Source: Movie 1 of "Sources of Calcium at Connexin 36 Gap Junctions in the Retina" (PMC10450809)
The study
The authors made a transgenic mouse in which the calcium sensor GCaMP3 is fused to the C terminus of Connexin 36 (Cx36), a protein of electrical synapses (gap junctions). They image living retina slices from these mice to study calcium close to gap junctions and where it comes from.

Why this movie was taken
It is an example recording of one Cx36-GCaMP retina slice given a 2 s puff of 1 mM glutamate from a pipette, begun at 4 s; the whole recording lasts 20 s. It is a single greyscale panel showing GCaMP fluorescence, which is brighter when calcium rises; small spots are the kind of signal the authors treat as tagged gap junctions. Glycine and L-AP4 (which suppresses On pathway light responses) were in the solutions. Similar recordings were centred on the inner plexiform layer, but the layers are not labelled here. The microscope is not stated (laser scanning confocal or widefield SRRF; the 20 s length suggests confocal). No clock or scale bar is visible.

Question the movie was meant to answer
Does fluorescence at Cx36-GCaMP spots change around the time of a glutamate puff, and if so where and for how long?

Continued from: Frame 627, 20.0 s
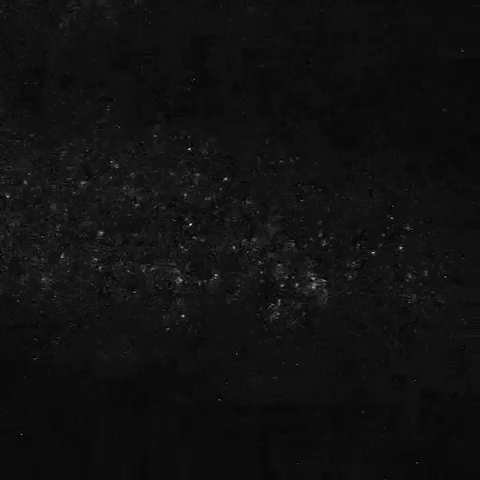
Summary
Cx36 gap junctions couple retinal neurons electrically, and GCaMP3 on the Cx36 tail reports calcium beside the channels. Glutamate could raise that calcium through NMDA or calcium-permeable AMPA receptors, voltage-gated channels or stores; pumps, exchangers and buffers would then lower it.

From 0 to 2.0 s the tagged junctions were faint and steady. At 2.9 s one stratum of the band, at the depth of the dense cluster, brightened as a whole: puncta and the haze between them rose together, by 36% relative to the other stratum, and the pair nearest the cluster rose about fourfold. In the same picture the tissue there was pushed apart, as by pipette pressure, and it stayed displaced for two updates, about 1.9 s. The tissue then sprang back but the brightness stayed, peaked at 40% (5.8 to 6.8 s) and fell gradually to 29% at 13.6 s and at most 15% at the end. The pair was back at rest by 16.5 s. The other stratum did not rise.

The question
Yes, fluorescence at Cx36-GCaMP spots changes with the puff. It rises in one stratum, from the band's far end to just short of the cluster's core, and lasts more than ten seconds. Of 28 puncta already visible there, 12 brightened clearly in the first update and one dimmed; in the other stratum one of 15 brightened. The cluster's core did not join in and dimmed slowly.

The rise starts about a second before the labelled 4 s onset, but the tissue push starts with it and lasts as long as the puff, so the labels probably run about one picture early. Glutamate-driven calcium is the best explanation. A lasting shift in depth cannot be excluded, because there is no vehicle puff, and compression after about 13.5 s makes the size of the late remainder uncertain.

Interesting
First, the rise takes one update at most but the fall takes more than ten seconds, while GCaMP3 decays at about 1 to 5 per second (PMC4630588). Calcium probably lingers through slow removal, stores or remaining glutamate. Confidence is moderate. Blocking sodium-calcium exchange or store uptake would test it; both shape recovery at Cx36-GCaMP junctions in cultured cells (PMC7168262).

Second, the response has a sharp border with the other stratum. It may mark a sublamina, one cell's arbor, or where the puff reached; the push is also centred in this stratum. Confidence in the border is high, in its cause low. Moving the pipette and staining for AII and bipolar cells would separate these.

Third, junctions recover at different rates: the pair reaches rest while the stratum is still raised. This could reflect different receptors, exchangers or amounts of tagged Cx36. Whether such a rise strengthens coupling through CaMKII or weakens it, as paired recordings with NMDA found (PMC12871922), is not shown here. Confidence is low. Receptor blockers with coupling measured in the same slice would test it.

